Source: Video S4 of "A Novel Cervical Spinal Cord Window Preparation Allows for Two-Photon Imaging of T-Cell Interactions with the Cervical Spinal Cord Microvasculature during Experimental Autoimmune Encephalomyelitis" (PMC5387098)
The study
The authors develop a surgical window over the neck (cervical) spinal cord of anaesthetised, ventilated mice with experimental autoimmune encephalomyelitis (EAE, a multiple sclerosis model), and use two-photon microscopy to film injected T cells in its small vessels.

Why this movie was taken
It is an example of a transferred T cell in a post-capillary venule at EAE onset. In vitro activated 2D2 CD4+ T cells (receptor specific for the myelin peptide MOG) were labelled with CellTracker CMAC (blue, cyan in the frames) and injected through a carotid catheter. Alexa Fluor 594 anti-endoglin antibody labels vessels (red, orange in the frames). Collagen second-harmonic signal is collected through the same filter as CMAC. Single panel, 200 × 200 µm field, 8 z-planes 3 µm apart at 79–100 µm depth, 61 frames over 20 min (about 20 s apart). Scale bar 20 µm. No flow arrow is seen in the first or last frame.

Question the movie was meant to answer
What does the T cell do over 20 min, relative to the vessel wall and the direction of blood flow?

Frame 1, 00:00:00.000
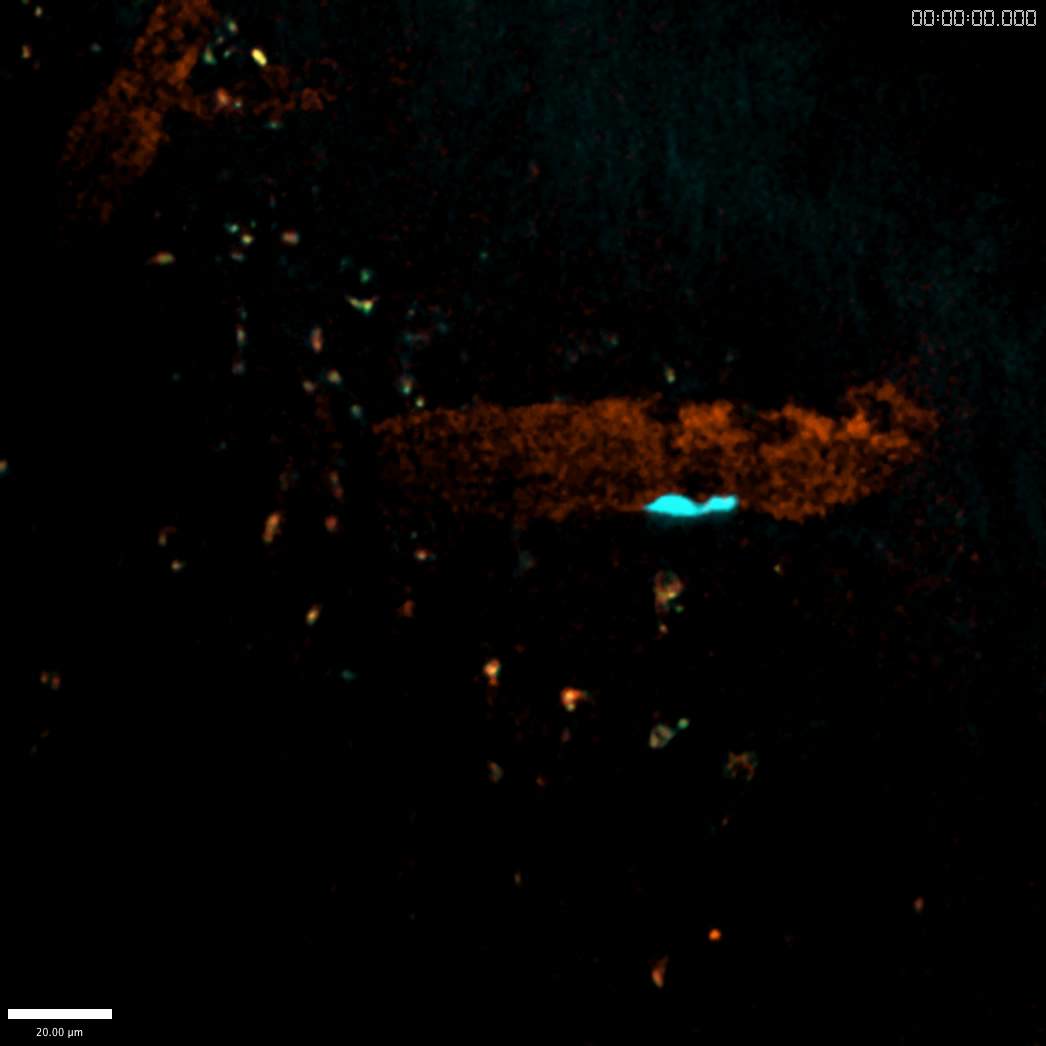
The system is an inflamed post-capillary venule in the cervical spinal cord, the type of vessel where T cells usually leave the blood in EAE. Anti-endoglin marks its endothelium as a band about 20 µm wide. A branch of another vessel lies at the edge of the field, and faint fibrous second-harmonic signal nearby is probably meningeal collagen.

From other work, activated CD4+ T cells are captured under flow through α4-integrin binding to VCAM-1, and LFA-1 binding to ICAM-1 helps hold them. They then polarise and crawl on ICAM-1 and ICAM-2, often against the flow, seeking a site to cross the blood-brain barrier. The movie tests whether this 2D2 cell stays put, crawls, detaches or crosses.

The cell is already past capture: the CMAC-labelled T cell lies flattened along one side wall, about 18 µm long and only 4–5 µm thick, with a bulky body and a narrower lobe joined by a slight waist. A freely carried cell would be rounder, so this shape suggests firm adhesion and polarisation, though one frame cannot show which end leads. It sits at the vessel's edge, so luminal and perivascular positions cannot yet be separated. Flow direction is not marked. Scattered spots bright in both channels are probably autofluorescent cells or debris, not other transferred T cells.

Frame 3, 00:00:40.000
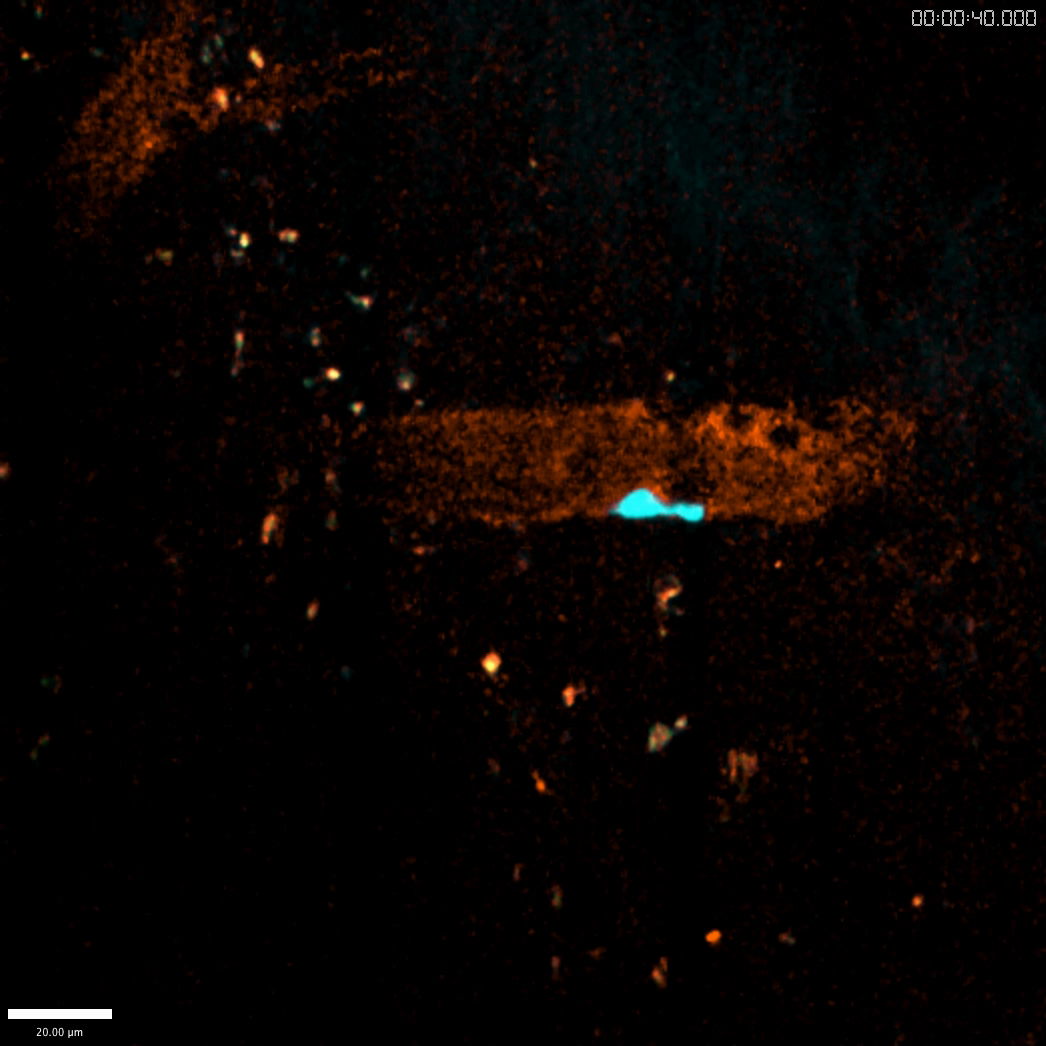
The T cell is crawling along the wall. Over 40 s it advances about 6 µm toward the side of the field where the other vessel lies, in two similar steps, while nearby autofluorescent spots barely shift. That is roughly 9–10 µm/min, far slower than rolling or being carried in blood, so it keeps its grip while its actin cytoskeleton probably drives it forward.

The direction settles the polarity left open earlier: the bulky body leads and the narrow lobe trails, probably as a uropod. The cell stays about 18 µm long, so its rear keeps pace, which implies that adhesions (probably LFA-1 bound to ICAM-1 and ICAM-2) form in front and release behind.

The body now bulges slightly further into the endoglin band. This fits a luminal position, but the projected view does not prove it. Flow direction is still unknown, so the cell could be moving with or against it.

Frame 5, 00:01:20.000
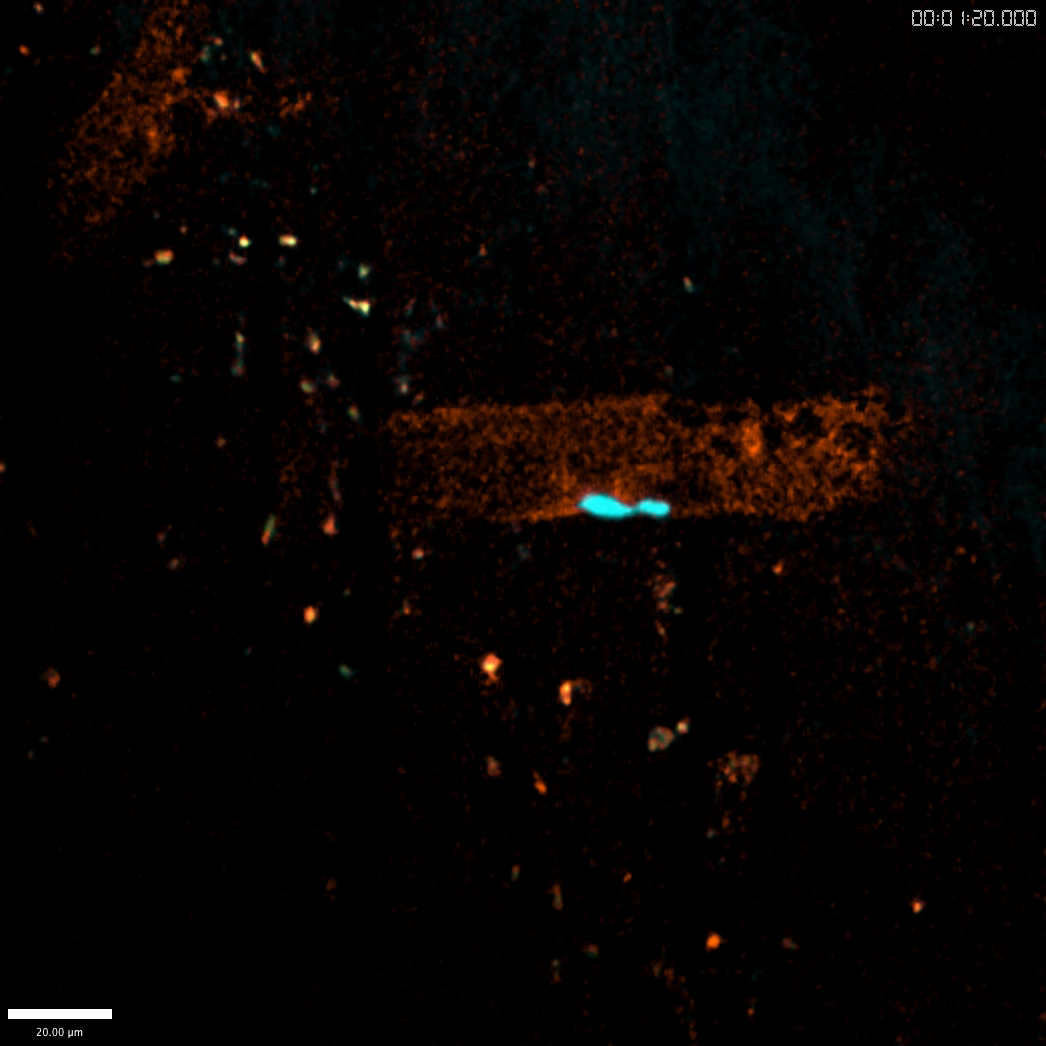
The T cell keeps crawling along the same wall in the same direction, at the same pace: another 6 µm or so in 40 s, about 9 µm/min, while the nearby autofluorescent spots hold their positions. Sustained adhesion and steering now look more likely than a brief slip.

The movement is uneven within the cell. The front advances about 4–5 µm in the first 20 s while the rear follows by only 2 µm, stretching the cell to about 20 µm. The rear then catches up by about 4 µm and the length returns to near 18 µm. This probably reflects actin-driven protrusion at the front, then myosin-driven contraction and adhesion release at the back, although the cell dims midway, perhaps from a focus shift, so its ends are less certain there.

The narrow lobe still trails behind a waist, supporting its reading as a uropod. The body's bulge into the endoglin band has flattened, so it was weak evidence for a luminal position. The cell shows no sign of detaching or leaving the wall.

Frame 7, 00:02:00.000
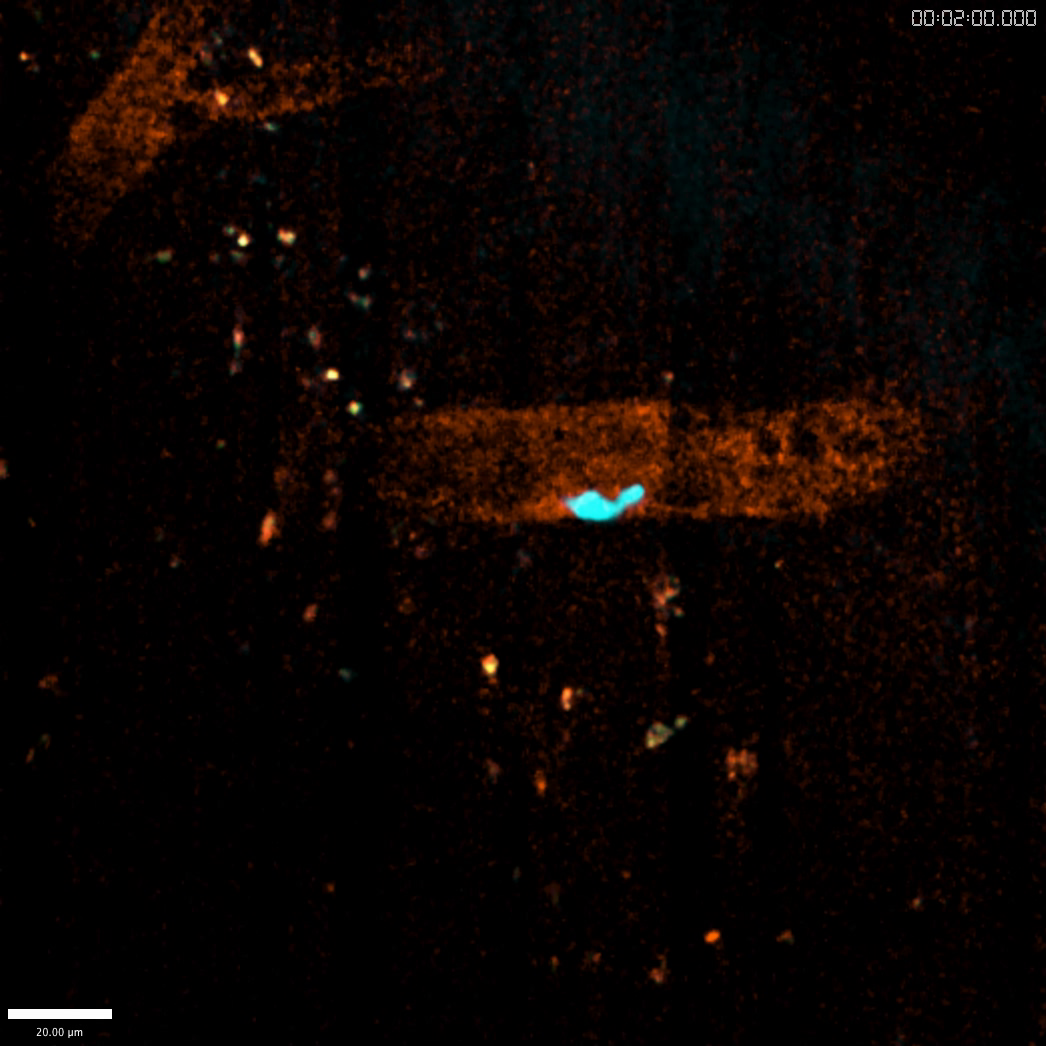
The T cell keeps crawling the same way but slows to about half its earlier pace. Its front gains only about 3 µm in 40 s, roughly 4–5 µm/min, and it becomes shorter and thicker. The rear does most of the moving, drawing in by about 4 µm in the first 20 s and then barely advancing, so the cell shortens from about 17 to 15 µm while its body thickens. Probably myosin-driven contraction and adhesion release at the back have outpaced protrusion at the front.

During that retraction the narrow lobe swings off the wall line and angles into the endoglin band, and it stays there, while the body remains at the edge. This fits a uropod raised from the endothelium into the lumen behind an adherent body, and it modestly favours a luminal position. The lobe could instead overlie the vessel's curved outer surface, and a slight focus shift is possible. Flow direction remains unknown.

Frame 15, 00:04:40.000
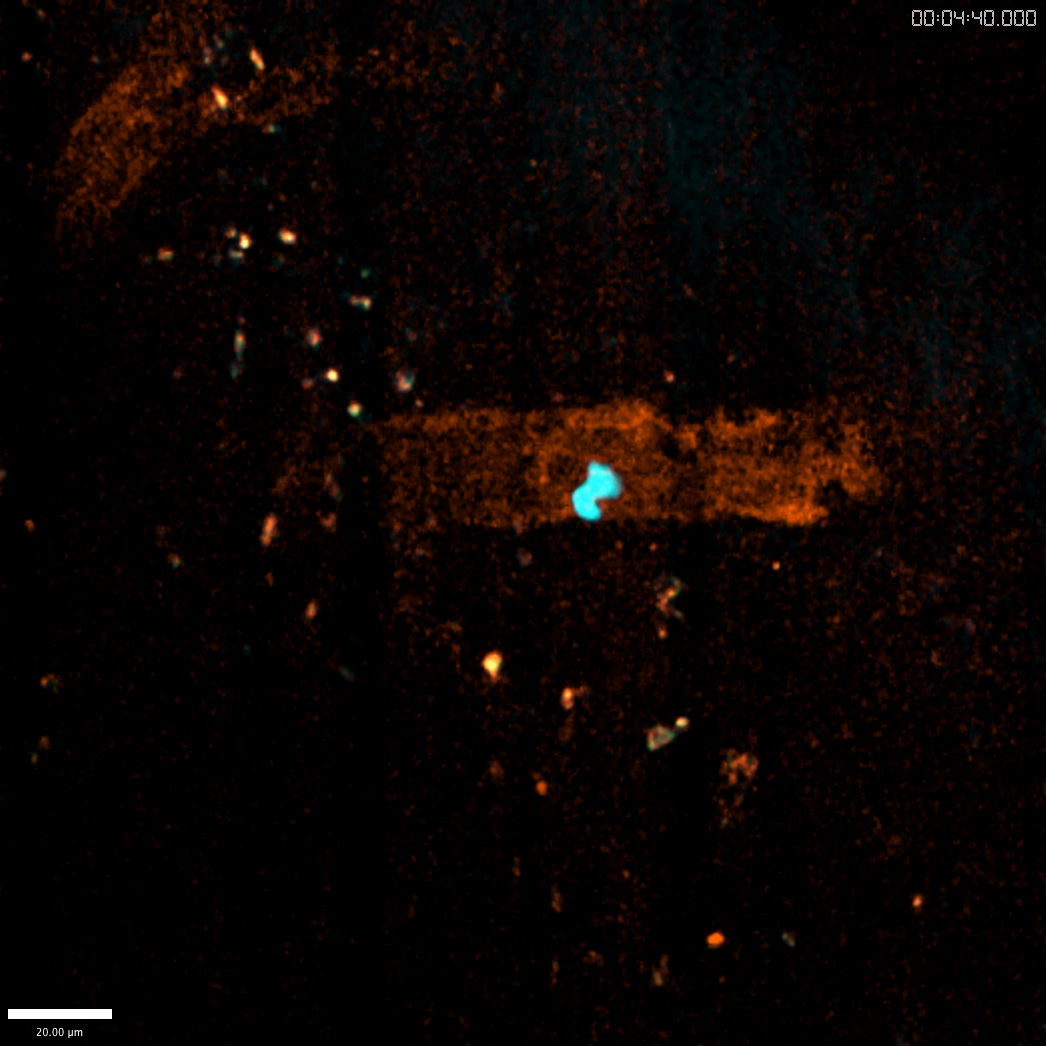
The T cell has stopped travelling along the wall and is reorganising its shape, probably as it loses its single front and rear. Its leading edge gains only 2 µm or so over two minutes, then draws back about 3 µm in the last 20 s. The rear meanwhile pulls in, shortening the cell along the vessel from about 15 to 9 µm.

The narrow lobe first settles back along the wall, so its tilt was temporary and weak evidence for a raised uropod. By 03:40 the rear half forks into two prongs. The inner prong then thickens, leaving a crescent across the vessel from the wall to about mid-width. This suggests new actin-driven protrusion around the curved endothelium, as in turning or local probing, although a passive tilt in the flow is possible.

Adhesion evidently holds. The cell remains within the endoglin outline, so this movie shows no crossing into tissue so far; luminal position and flow direction remain unproven.

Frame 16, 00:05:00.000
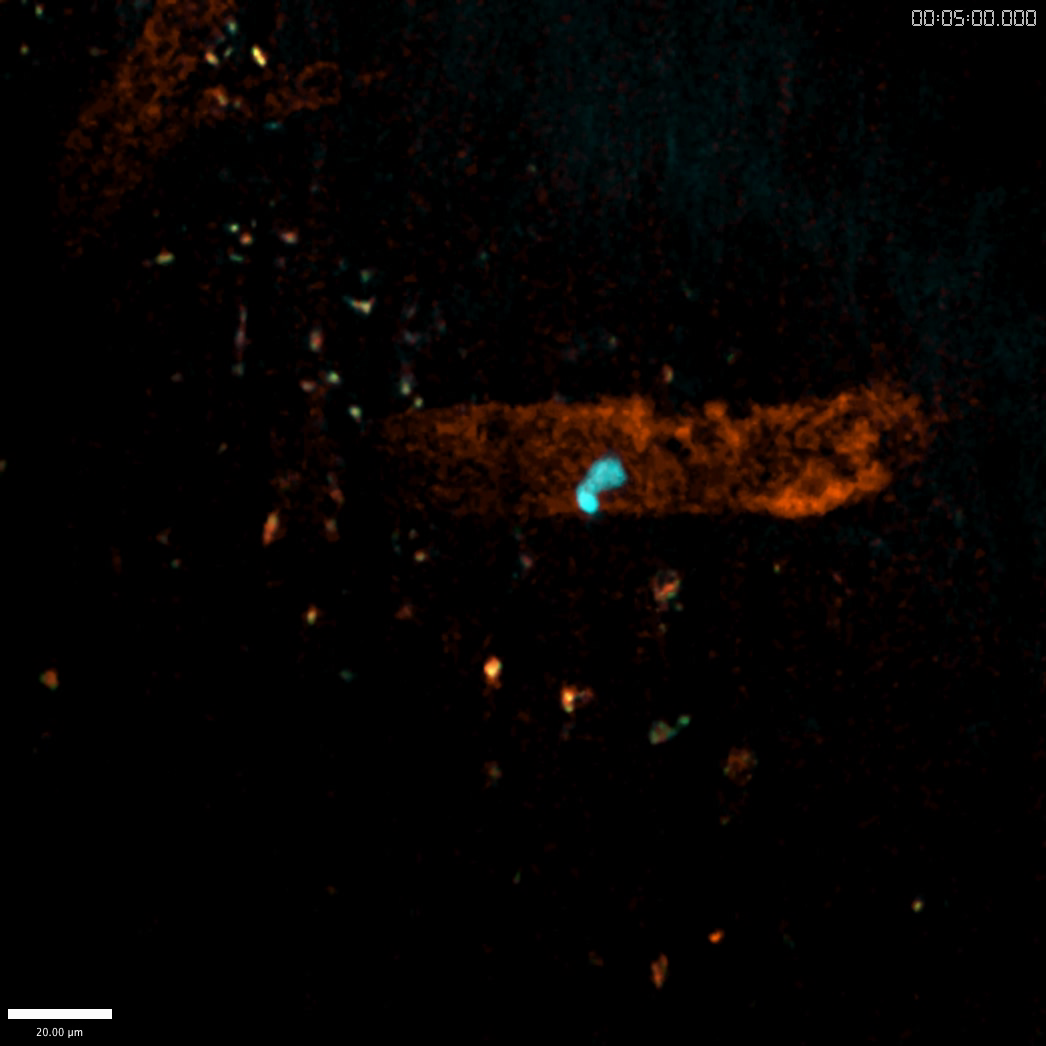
The T cell stays anchored but redistributes its bulk, probably taking on a new front-rear axis. In 20 s the crescent resolves into two unequal lobes: a compact, bright one about 4 µm wide at the wall, joined by a neck to a broader, dimmer one about 7 µm wide near mid-vessel. The broad lobe points obliquely back from the earlier crawling direction, while the cell's centre shifts only about 1 µm, so this is reshaping rather than renewed crawling.

If the broad lobe is a new actin-driven front and the wall lobe the new uropod, the cell may be preparing to turn or reverse; only later movement can show that. The imaged depth seems to have shifted, since the endoglin pattern and surrounding spots also change, so the lobes' brightness difference may not reflect cell thickness. The neck could suggest squeezing through endothelium, but both lobes remain within the endoglin outline, so crossing is not shown.

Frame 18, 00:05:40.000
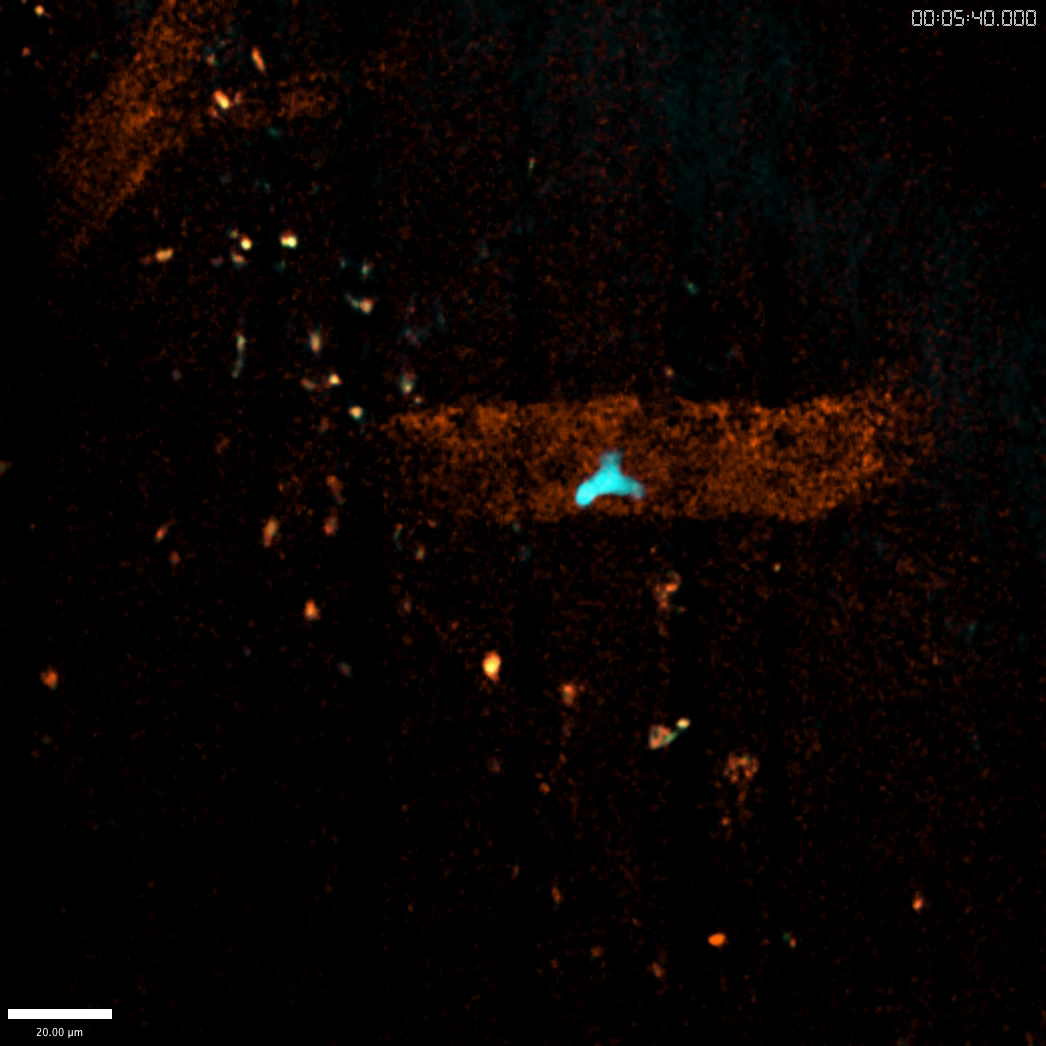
The T cell is still anchored but now extends in more than one direction, probably because competing actin-driven fronts have replaced the single new front suggested at 05:00. The broad mid-vessel lobe becomes angular within 20 s, then divides into two prongs by 05:40: one points across the vessel, the other back along it, opposite to the earlier crawl. The backward prong accounts for most of the growth, lengthening the cell along the vessel from about 9 to 12–13 µm, while the lobe nearest the wall moves only about 1 µm and probably remains a point of adhesion.

Two diverging prongs are harder to explain by drag alone, so active probing of the endothelium now looks more likely than passive tilting in flow. The cell has not committed to reversal, since its wall lobe has not followed.

The neck has filled in, weakening the hint of squeezing through endothelium. All three arms stay within the endoglin outline, so crossing is not shown.

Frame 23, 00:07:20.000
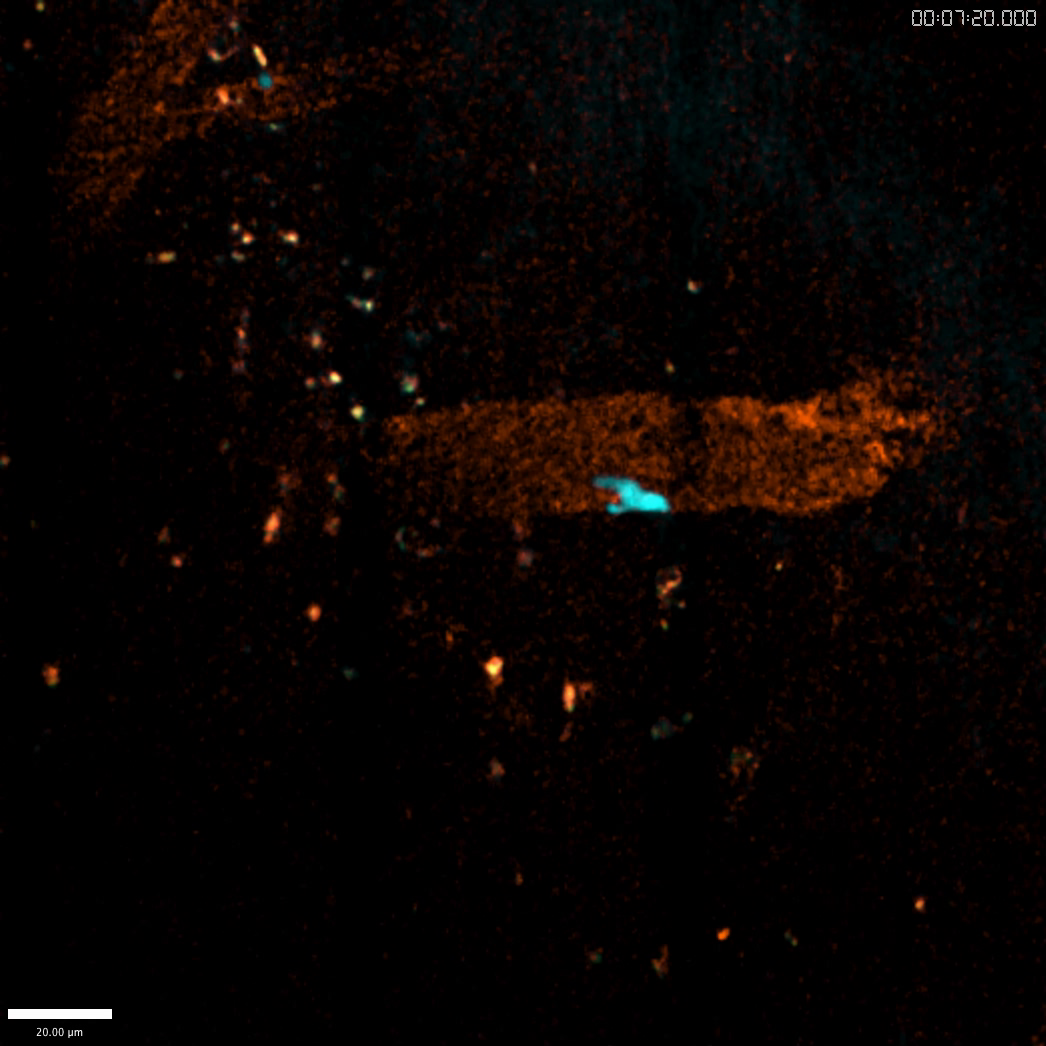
The T cell has turned around: it settles its competing fronts in favour of the backward prong and begins creeping opposite to its first crawl. This prong thickens by 06:00, then extends obliquely to the side wall by 06:40. The prong across the vessel narrows and is gone by 07:00, while the former wall lobe thins and draws away from the wall, so it was not a lasting anchor. At 07:20 the bulk lies in the new front, with two thin prongs trailing. Both ends advance about 4–5 µm in 100 s, roughly 3 µm/min, well below the first crawl. Actin polymerisation probably concentrated in the winning prong, with contraction and adhesion release retracting the others.

If flow direction stayed constant, the cell has now moved both with and against it, so flow alone does not set its path. It remains within the endoglin outline, with no crossing shown.

A second CMAC-positive body lodges in the side branch of the neighbouring vessel: a round spot about 3 µm across, without endoglin signal, absent at 06:40 and present at 07:00. Arrival within one 20 s interval suggests delivery by blood. It is much smaller than the crawling cell, so it is probably a labelled T-cell fragment, although the edge of a whole cell reaching into the imaged depth is possible.

